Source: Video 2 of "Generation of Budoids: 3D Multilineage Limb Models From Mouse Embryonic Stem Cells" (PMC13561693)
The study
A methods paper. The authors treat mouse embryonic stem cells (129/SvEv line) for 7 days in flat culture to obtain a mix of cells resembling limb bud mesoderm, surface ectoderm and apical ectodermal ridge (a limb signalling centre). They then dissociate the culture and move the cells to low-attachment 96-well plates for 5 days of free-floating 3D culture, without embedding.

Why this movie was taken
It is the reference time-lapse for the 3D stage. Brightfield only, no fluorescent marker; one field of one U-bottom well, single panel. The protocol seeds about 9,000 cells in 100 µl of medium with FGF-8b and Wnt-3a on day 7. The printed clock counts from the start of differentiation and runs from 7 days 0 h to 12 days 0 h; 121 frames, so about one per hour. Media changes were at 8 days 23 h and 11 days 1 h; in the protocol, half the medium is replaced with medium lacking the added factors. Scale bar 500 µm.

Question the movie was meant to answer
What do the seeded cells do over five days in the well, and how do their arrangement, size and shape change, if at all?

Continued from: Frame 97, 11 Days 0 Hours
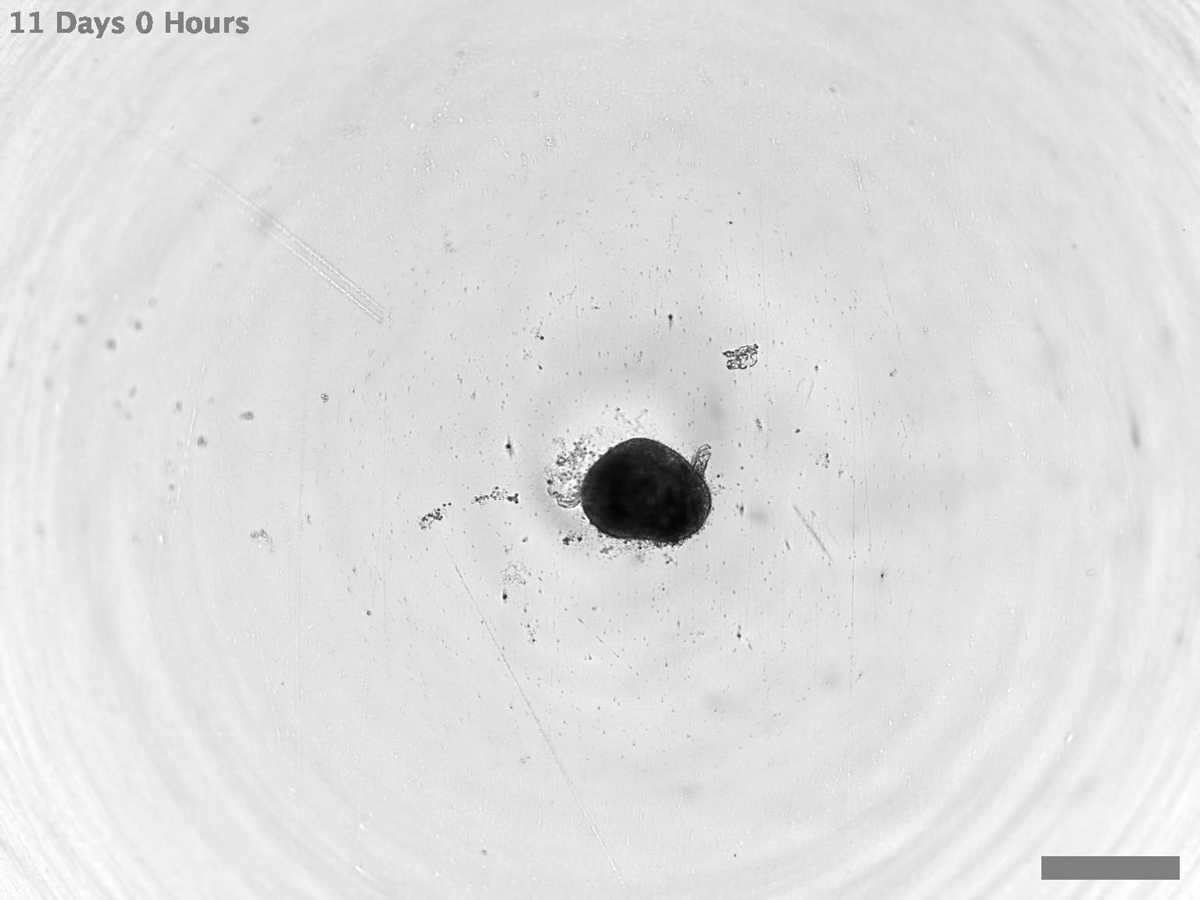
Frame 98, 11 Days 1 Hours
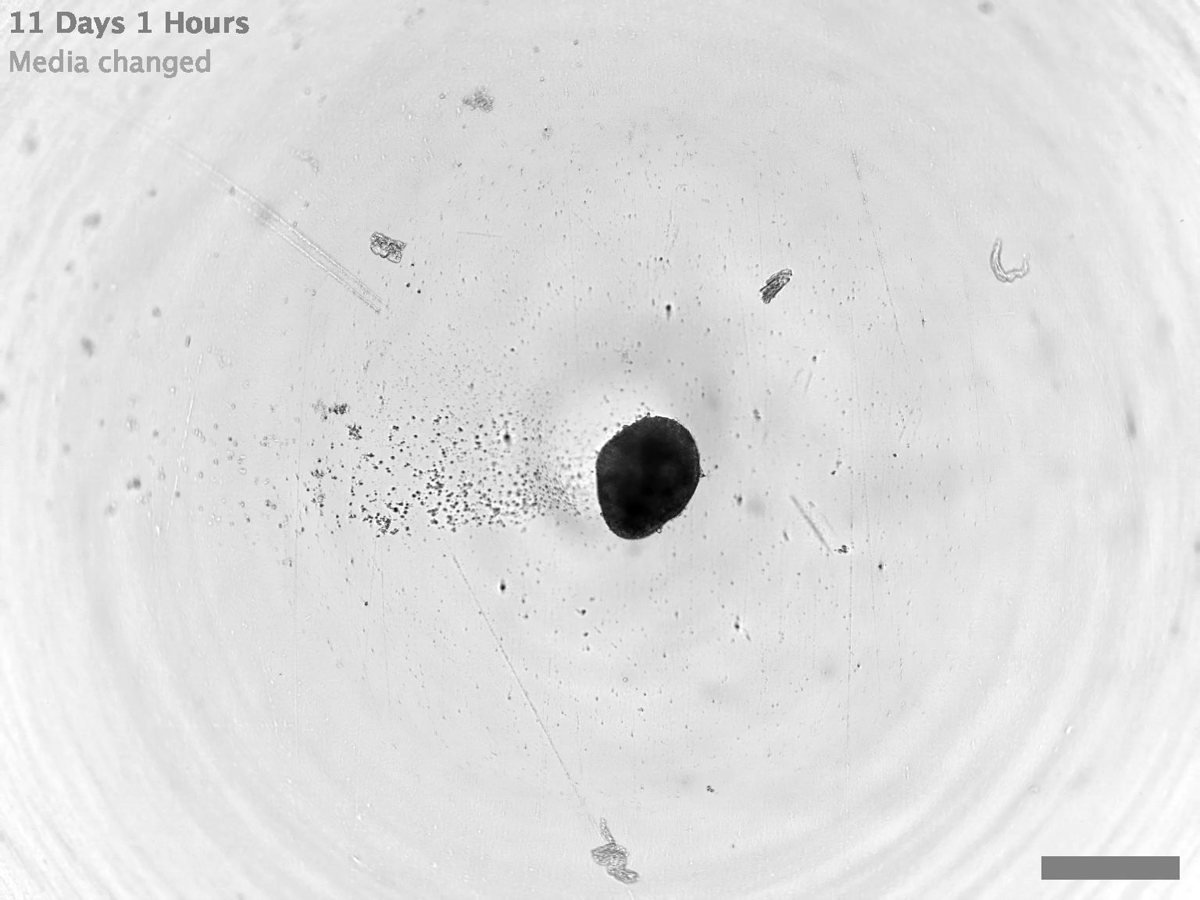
The second medium change again tests what is truly tissue: the core stays in one piece and keeps an asymmetric form, while its loose cells wash away. Flow has swept much of the halo into a one-sided plume more than 1 mm long, mostly single round bodies and small clusters. Even after days beside the core, these cells formed few bonds strong enough to resist pipetting; only a few small bodies still cling to the margin. The ragged fragment is gone from the margin, so its tether was weak at best.

The core's long axis has swung through most of a right angle, and its projection is now about 0.46 × 0.36 mm, some 7% smaller in area. A simple turn in the plane does not fully reproduce the new outline, so the core has probably also rolled to show another face. With its margin intact, that is likelier than losing tissue, though peripheral cells may have been stripped. Its dome and flatter side are still recognisable. A lopsided shape that survives such handling is built into a cohesive tissue, not imposed by its resting position or flanking cells.

This replacement probably leaves at most a quarter of the original FGF-8b and Wnt-3a; no response is visible yet.

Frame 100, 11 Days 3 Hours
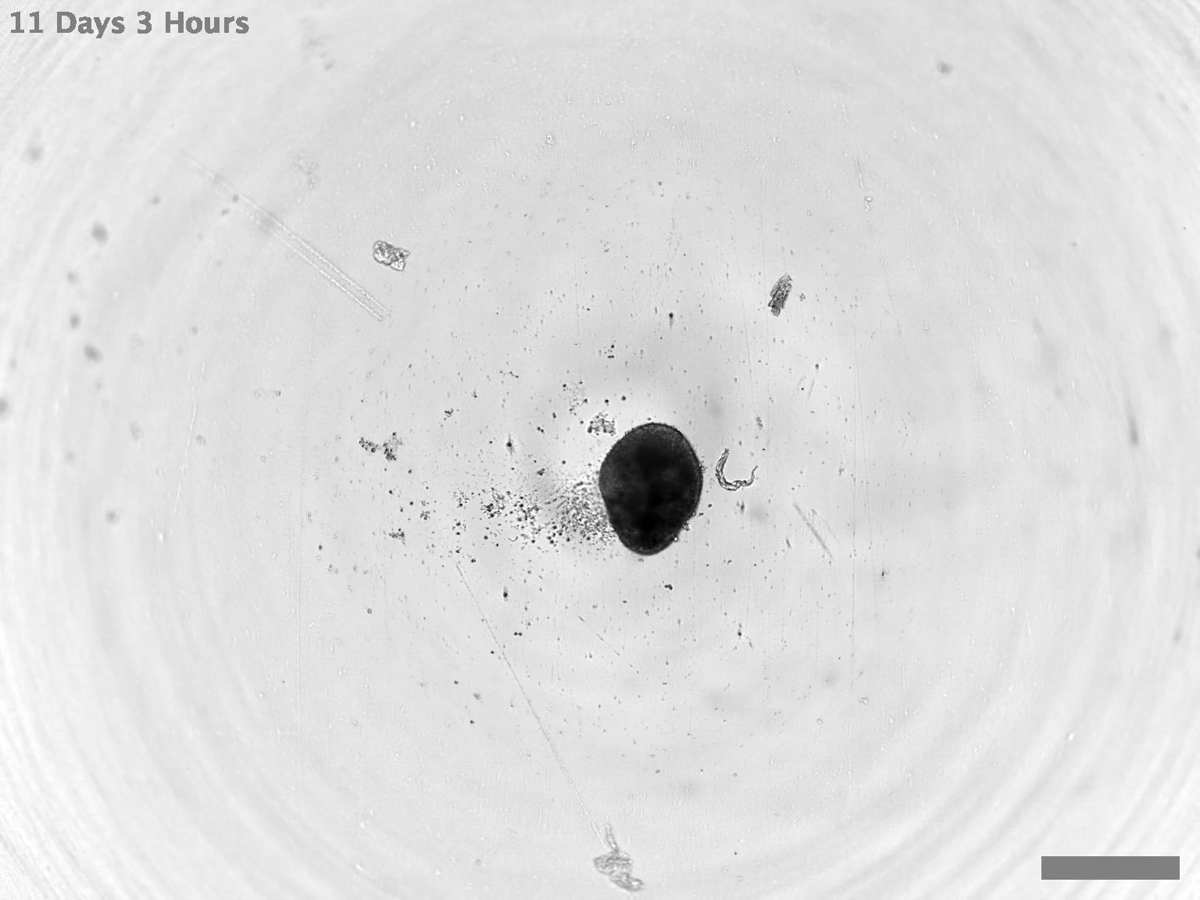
The loose cells are settling back toward the core passively, as after the first medium change, while the core holds its form. The plume, more than 1 mm long, draws in to about half that length and piles up against one flank. The hook-shaped strand covers about 1.2 mm in the first hour, then stops just short of the core. That is far too fast for migration and fits sliding down the curved floor. A loose clump arrives on the other side at a similar pace, while two ragged pieces farther out stay put, probably snagged.

The core barely moves relative to marks on the well floor, so it is not travelling to meet these cells. It measures about 0.48 × 0.37 mm; the slight lengthening is within what a small turn could produce, so no new growth is established. Its dome and flatter side persist. A few small bodies remain on the margin, but neither their uptake nor a response to the diluted FGF-8b and Wnt-3a is visible after two hours.

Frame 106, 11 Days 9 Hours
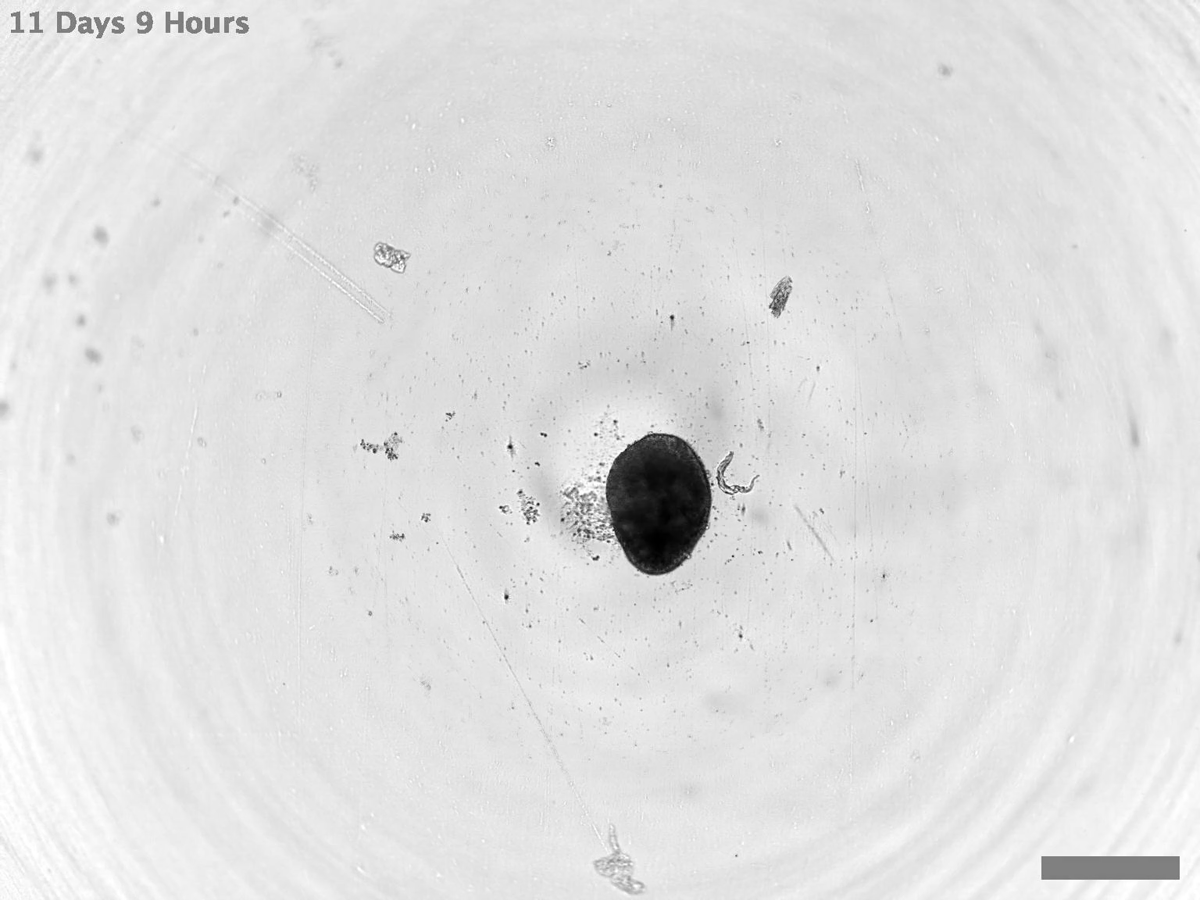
The core is still growing, and the growth runs mainly along its long axis. It lengthens from about 0.48 to 0.51 mm while its width stays near 0.37-0.38 mm, adding about 12% in area in six hours. At nearly 2% per hour this is as fast as before the medium change or slightly faster, so diluting FGF-8b and Wnt-3a has not stopped growth. Part of the rise may be the core rolling back after the pipetting, and slight tilting could exaggerate the lengthening. Continued division is the likeliest source of the rest, with matrix swelling possible. The outline is becoming a smoother egg with one narrower end, suggesting that cells still rearrange locally even as the overall asymmetry persists.

Most of the loose cells finish collecting by about 11 d 6 h, leaving a compact patch beside the core and a separate small cluster, then barely move, as expected when settling is complete. One clump reaches the margin at 11 d 4 h and is gone an hour later, either captured or hidden underneath. The core drifts about 0.06 mm, nearly meeting the stationary hook-shaped strand, but without evidence of attachment.

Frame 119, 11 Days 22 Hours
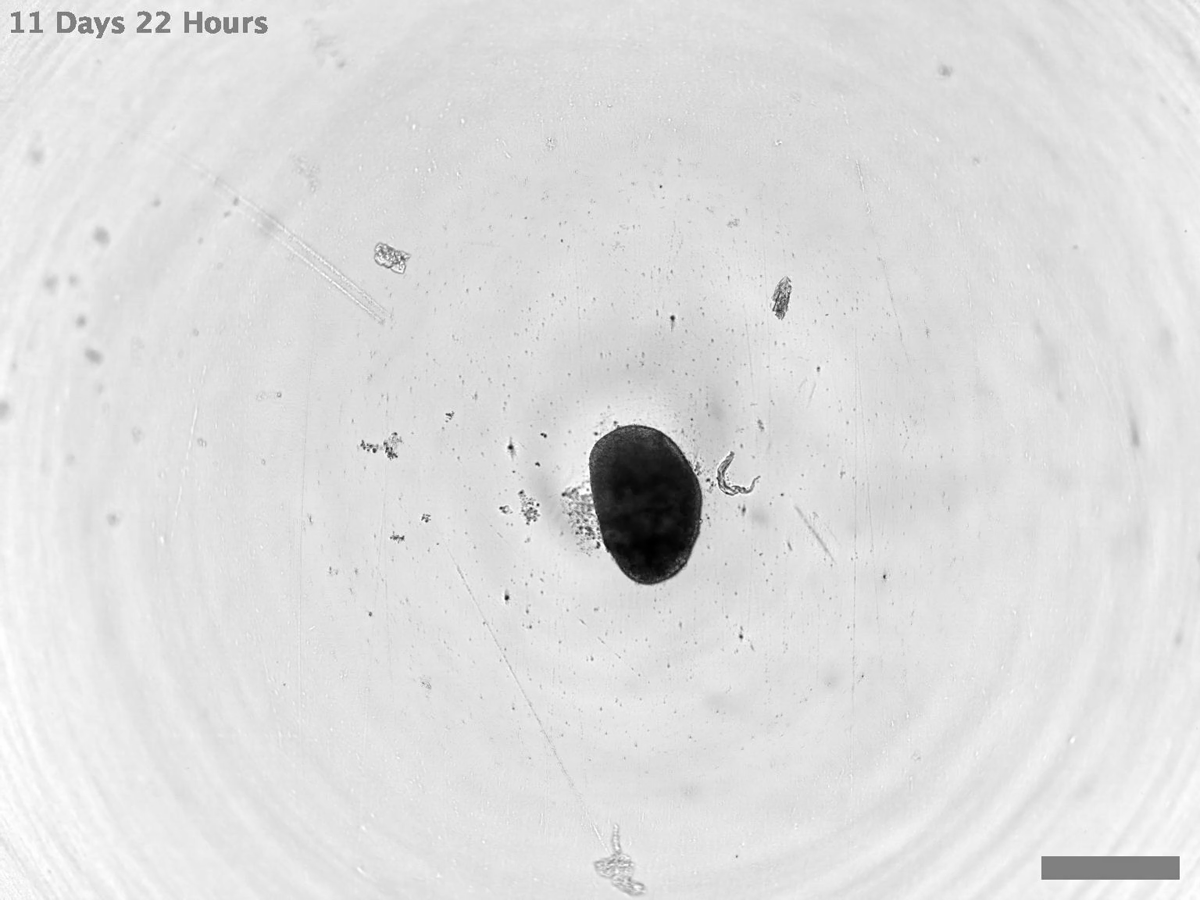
The core keeps growing and becomes more elongated, but its growth slows in the second half of the interval. It lengthens from about 0.51 to 0.58 mm and widens only from about 0.38 to 0.39 mm, adding some 20% in area without a jump. The pace holds near 2% per hour until about 11 d 16 h, then drops to about 1%. The slowing may mean that fewer cells are dividing as they differentiate, or that a larger body is less well supplied; a change of tilt as the core rocks could also contribute. Surface tension alone should shorten such a body. Its continued elongation therefore points to directional growth or cell rearrangement, or to stiffer tissue resisting rounding. Cartilage formation drives elongation in other budoids (PMC12662206), but whether it does so here is unknown.

The core also rocks slowly. It leans onto the hook-shaped strand by 11 d 13 h, then withdraws and swings its long axis back the other way, leaving the strand in place. Hours of contact without capture show that the strand does not bind firmly. Uneven growth may shift the core's balance on the curved floor, though contractile activity could contribute. The halo patch narrows mainly as the returning core covers it, so uptake is not established.

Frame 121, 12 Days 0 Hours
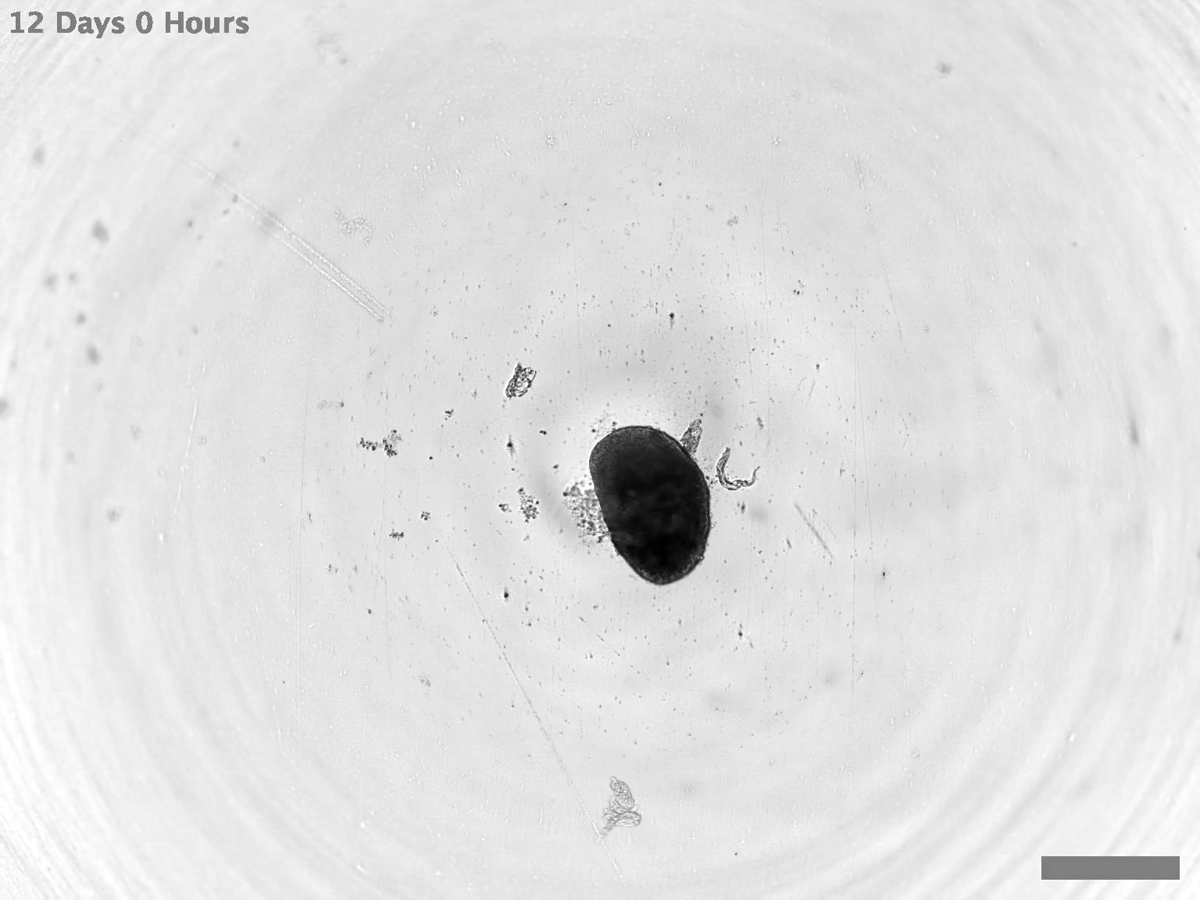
The core ends the five days as a cohesive, egg-shaped tissue about 0.58 × 0.40 mm. Its projected area rises by another 2-3% over two hours, partly perhaps because it tilts as it moves, so this adds little beyond the slow growth already under way. It pivots slightly around its broad end, swinging the narrower end away from the loose-cell patch. More of that patch reappears, confirming that the core had covered some of these cells rather than absorbed them.

Three ragged pieces slide inward from different directions, two by about 0.55 mm in the first hour, then slow or stop. This fits release from snags and passive sliding, perhaps after a small jolt. One now touches the core; incorporation is not shown.

Since 8 d 10 h, projected area has roughly tripled. If height matches width, volume has risen four- to fivefold, or just over two doublings, most simply by division with probable help from uptake or matrix. The system thus went from aggregation and rounding to sustained, asymmetric growth; whether limb-like cell types or cartilage underlie it needs markers.

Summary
Dissociated cells that cannot grip the low-attachment floor build a tissue by binding one another. Clumps and single cells, scattered at 7 d 0 h, collected by 7 d 1 h into a loose sheet about 1 mm across, mainly by settling. The sheet then contracted to 0.47 mm by 7 d 4 h and to a dense core of about 0.28 × 0.31 mm by 7 d 19 h. Cadherin adhesion and actomyosin tension probably drove this, though neither is visible. Loose cells drifting in from the outer floor gathered around it as a halo without joining.

The core became nearly circular by 8 d 10 h while its projected area fell by about a tenth, then widened gradually, at about 1% of its area per hour, as some halo clumps disappeared at its margin. Growth quickened to nearly 2% per hour by day 11, continued after both medium changes, and slowed to about 1% from roughly 11 d 16 h. Division is the simplest source, with matrix swelling and uptake possible contributors. The core lost its roundness by 10 d 11 h and reached about 0.58 × 0.40 mm at 12 d 0 h. Both medium changes displaced loose cells but left the core intact, confirming its cohesion.

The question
The seeded cells aggregate, compact, round up and then grow into one asymmetric, egg-shaped tissue, while some stay outside. The movie answers this clearly for arrangement and projected shape: compare 7 d 0 h (scattered), 7 d 19 h (compact core with halo), 9 d 4 h (nearly round), 11 d 0 h (domed, with one flatter side) and 12 d 0 h (elongated). It answers only partly for size. Projected area roughly triples after 8 d 10 h, but height is unseen and a roll at 11 d 1 h alone changed it by about 7%, so volume and cell number are estimates. Cell identity, cartilage and the sources of growth are not answered. This is also a single well, so reproducibility is unknown.

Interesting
1. Rounding gives way to elongation. The tissue smoothed bumps on day 8 but built asymmetry from about 9 d 20 h, and stayed lopsided when it was turned and probably rolled at 11 d 1 h. In other budoids, brief FGF-8b and Wnt-3a raised the share that break symmetry from about 5% to about 81%, and the break depends on BMP-regulated cartilage formation at one pole (PMC12662206). That is the leading explanation, but this movie does not show it. I am confident of the shape change, not the cause. Test with lineage and SOX9 reporters, EdU, light-sheet imaging and stiffness mapping.

2. Growth has phases. The core tightened slightly from 7 d 19 h to 8 d 10 h, grew at a rising pace, then slowed on the last day. Death or compaction may have offset early division, and differentiation or poorer supply may explain the late slowing. The rates are fairly secure as projected area, the causes guesses. Test with timed cell counts, EdU and caspase staining. Wells with FGF-8b and Wnt-3a maintained would show whether dilution affects later growth.

3. Incorporation appears selective. Clumps vanished at the margin at 8 d 12–14 h, 8 d 18–22 h and 9 d 13–15 h, the first with a small rise in core area and the last with quicker growth, while many cells stayed loose. They may differ in adhesion, fate or viability; elsewhere ridge-like cells aggregate poorly (PMC12662206). Confidence is moderate, because cells can hide beneath the core. Test with mosaic labelling, viability dyes and sequencing of both fractions.

